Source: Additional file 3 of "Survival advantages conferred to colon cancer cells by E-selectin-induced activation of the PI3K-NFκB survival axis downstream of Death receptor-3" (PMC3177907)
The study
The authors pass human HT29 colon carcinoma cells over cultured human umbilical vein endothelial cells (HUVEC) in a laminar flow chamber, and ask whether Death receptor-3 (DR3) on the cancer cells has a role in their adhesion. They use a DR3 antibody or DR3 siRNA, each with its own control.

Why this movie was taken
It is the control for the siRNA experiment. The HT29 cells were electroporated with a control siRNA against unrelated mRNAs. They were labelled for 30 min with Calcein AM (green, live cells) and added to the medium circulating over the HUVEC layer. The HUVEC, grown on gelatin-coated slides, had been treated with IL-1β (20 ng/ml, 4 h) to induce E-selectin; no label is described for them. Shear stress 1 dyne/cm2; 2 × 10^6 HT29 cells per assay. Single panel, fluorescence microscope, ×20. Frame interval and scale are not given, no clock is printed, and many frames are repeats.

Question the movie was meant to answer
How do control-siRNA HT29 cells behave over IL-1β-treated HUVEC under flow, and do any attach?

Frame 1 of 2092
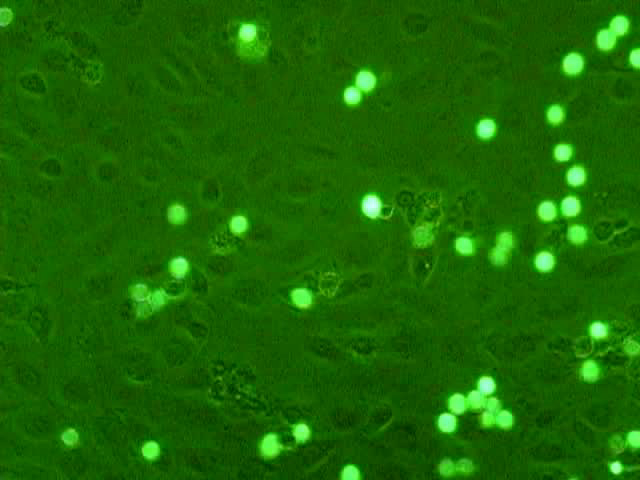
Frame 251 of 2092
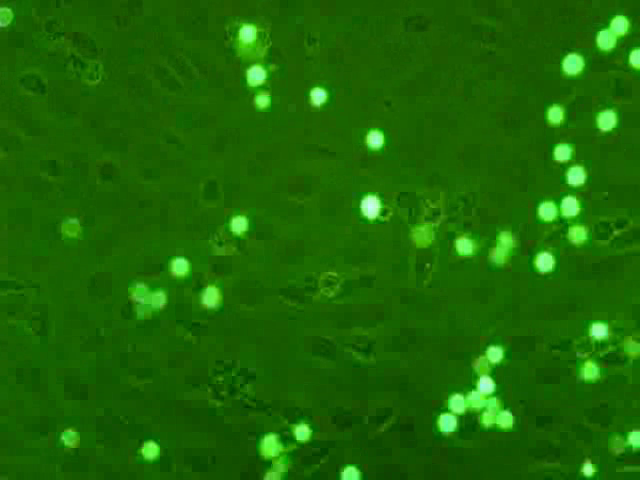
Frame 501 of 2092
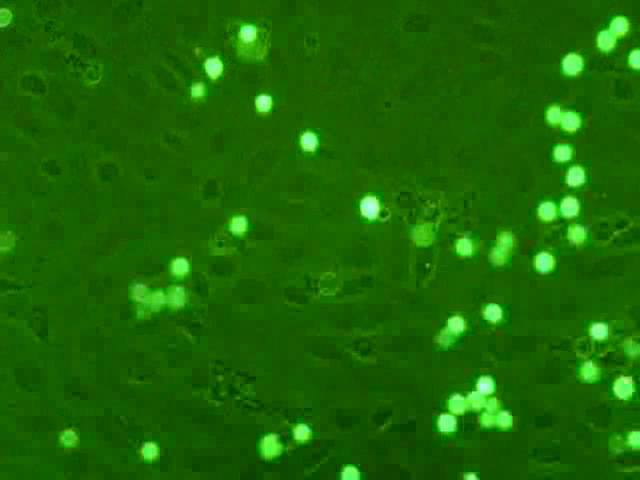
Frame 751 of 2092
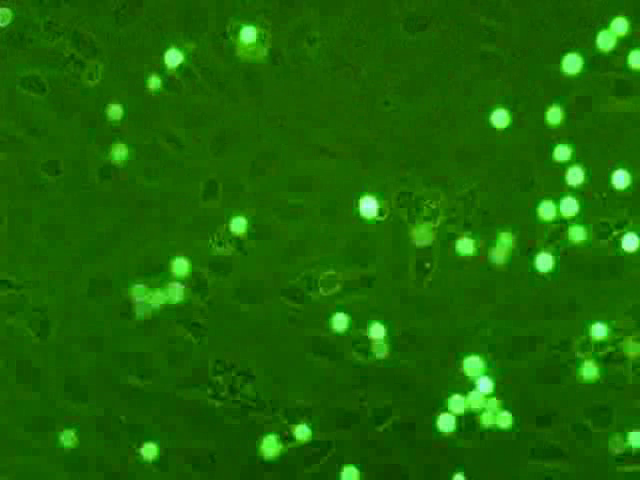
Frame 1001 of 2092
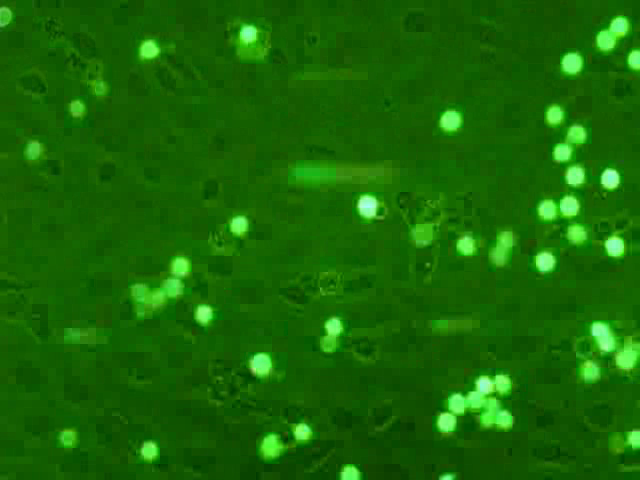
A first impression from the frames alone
Successive rollers slow and speed up at the same places along one lane, which suggests a fixed speed map on the endothelium. The notes read the stop-and-go motion as random bond failure under each cell. The contact sheets suggest a spatial component. The first central roller slows abreast of the bright held cell (about 3-4 diameters over frames 225-501). It then runs about 7 diameters over 562-730 and slows again near the downstream edge. A second roller, hundreds of frames later, jumps about 5 diameters (1011-1067) and brakes in the same stretch (about 4 diameters over 1067-1251). It quickens again in the next stretch (1348-1404) and slows near the same downstream region. A third cell runs about 2.5 diameters (1348-1404), then slows abreast of the same held cell (1404-1501). The first roller's neighbour, in an adjacent lane, shows a similar slow-fast-slow sequence. None of these cells touches the held cell where it brakes. Other lanes do not change speed at these moments, so a pump change is a poor explanation. Individual HUVEC may differ in E-selectin or surface height, so position rather than chance may set much of the rolling speed. Only three or four cells support this, and distances are eye estimates.

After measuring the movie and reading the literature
Rolling cancer cells slow at shared endothelial spots
In one field, colon cancer cells that rolled over the same strip of vessel-lining cells tended to slow and speed up at the same places (10 of 11 cell pairs), which suggests, without proving the cause, that something fixed on the surface sets part of their speed.

Two tests that the interpretation needs could not be run: no E-selectin or height image exists, and no other movie or later field has enough rollers sharing a lane. What follows is one field of one slide.

HT29 cells at 1 dyne/cm2 roll over IL-1beta-treated HUVEC in fits and starts. The first reader proposed that successive rollers brake at the same places. Tracking supports this as a statistical tendency.

In frames 1-1497 24 long roller tracks were followed while held cells stayed put. Three cells crossed the central lane hundreds of frames apart. All three lingered at x 440-480 (102, 165 and 100 frames), then ran through the next 40 px in 48, 8 and 21. Both cells that went on slowed at x 290-350, near the bright held cell without touching it, and sped up at x 110-200.

Across the field, 12 cells form 11 pairs that pass within 24 px of the same points, and 10 of 11 correlate positively (5.7 expected, p=0.015). Pooled r is 0.40 against a shifted-track null of 0.01±0.12, and 0.36 without the lane pairs. No single cell carries it (0.34-0.42 on dropping each), and four pairs sharing no cell are all positive. Correlation falls with lateral distance, is absent beyond 48 px, and peaks at zero offset along flow. Cells do not change speed together, in a test that would detect a common change of about 0.4 log units but not 0.2. It survives leaving out 70 px around held cells, 300-frame separation and detrending.

Several measurements temper this. Only 2 of 11 pairs align best unshifted. Position explains 43% of log dwell variance in the lane, but shifted tracks already reach 19%. Detrended, the 12-24 px class alone gives p=0.093. HUVEC texture hardly predicts dwell, and nothing visible marks the speed step. At one spot two cells do brake against a held cell, an ordinary collision.

The cause is inferred. Uneven E-selectin fits the scale, the paper's E-selectin dependence, slower rolling at higher density and mixed expression in activated HUVEC. Surface height or residue from earlier rollers remains open. The paper's text as read and its only flow figure, Figure 1, count attached cells and do not analyse rolling. Its ingredients are known; the shared places were not found in the searches, though older rolling studies could not be opened. A real but modest result.

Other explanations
1. Random bond failure only: by itself predicts no alignment, yet r=0.40 against null 0.01±0.12 and 10 of 11 pairs positive. It surely supplies much of the remaining variance. About 8% as sole cause.
2. Pump or frame-timing changes: predicts synchrony; found -0.006, and the test detects a shared 0.4 log-unit change but not 0.2. Under 3% as main cause.
3. Held cells as obstacles or flow shadows: cells 9+19 and 13 do brake at x 570-580 against a held cell at x 554 and then jump. Yet r=0.49 with 70 px excluded around held cells. Unlabelled or briefly held cells may be missed. About 5%.
4. Slowing with time since entry: r=0.34 after detrending, though the 12-24 px class alone weakens to p=0.093. About 3%.
5. Residue of earlier rollers: not tested and not excluded, about 10%; also a fixed map, but not an endothelial one.
6. Surface height versus E-selectin: not separable here.

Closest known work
Nearest opened: PMC6543489. LPS-treated HUVEC form E-selectin-negative and -positive subpopulations. Same: uneven E-selectin in activated HUVEC. Differs: LPS not IL-1beta, flow cytometry in HUVEC, no rolling cells.
PMC8280113 (opened): KG1a cells roll more slowly on denser E-selectin. Differs: artificial surface, leukaemic cells, no map of place.
PMC4726309 (opened): jerky monocyte rolling put down to receptor clusters on the rolling cell, the cell-side rival; no test of place in the passages read.
PMC5663538 (opened) colon cancer lines on selectins; PMC3874033 (opened) prostate cancer cells on IL-1beta HUVEC; PMC7548125 (opened) spectrin and CD44 change rolling frequency and duration, not velocity; PMC10366498 (opened) tagged E-selectin. None compares successive rollers at one place, in the passages read.
What is left as new: successive tumour cells sharing slow and fast places on a living monolayer.
Recalled, not opened, leads only: Goetz 1994, Damiano 1996, Kim and Sarelius 2004; they may hold the general point. Searches 20-26 and 30-32 did not return them.

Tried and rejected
First detector threshold found no cells; the next double-detected some cells; replaced by a wider detector, flow-directed linking and stitching. Tested and not supported as main cause: field-wide timing, held-cell obstacles and slowing with time, dependence on any one cell. Correlation beyond 48 px laterally was absent, against a broad gradient. HUVEC image as predictor was weak. The lane R2 of 0.43 is partly autocorrelation (null 0.19), so it is no longer used as an effect size. Replication failed for want of shared lanes.

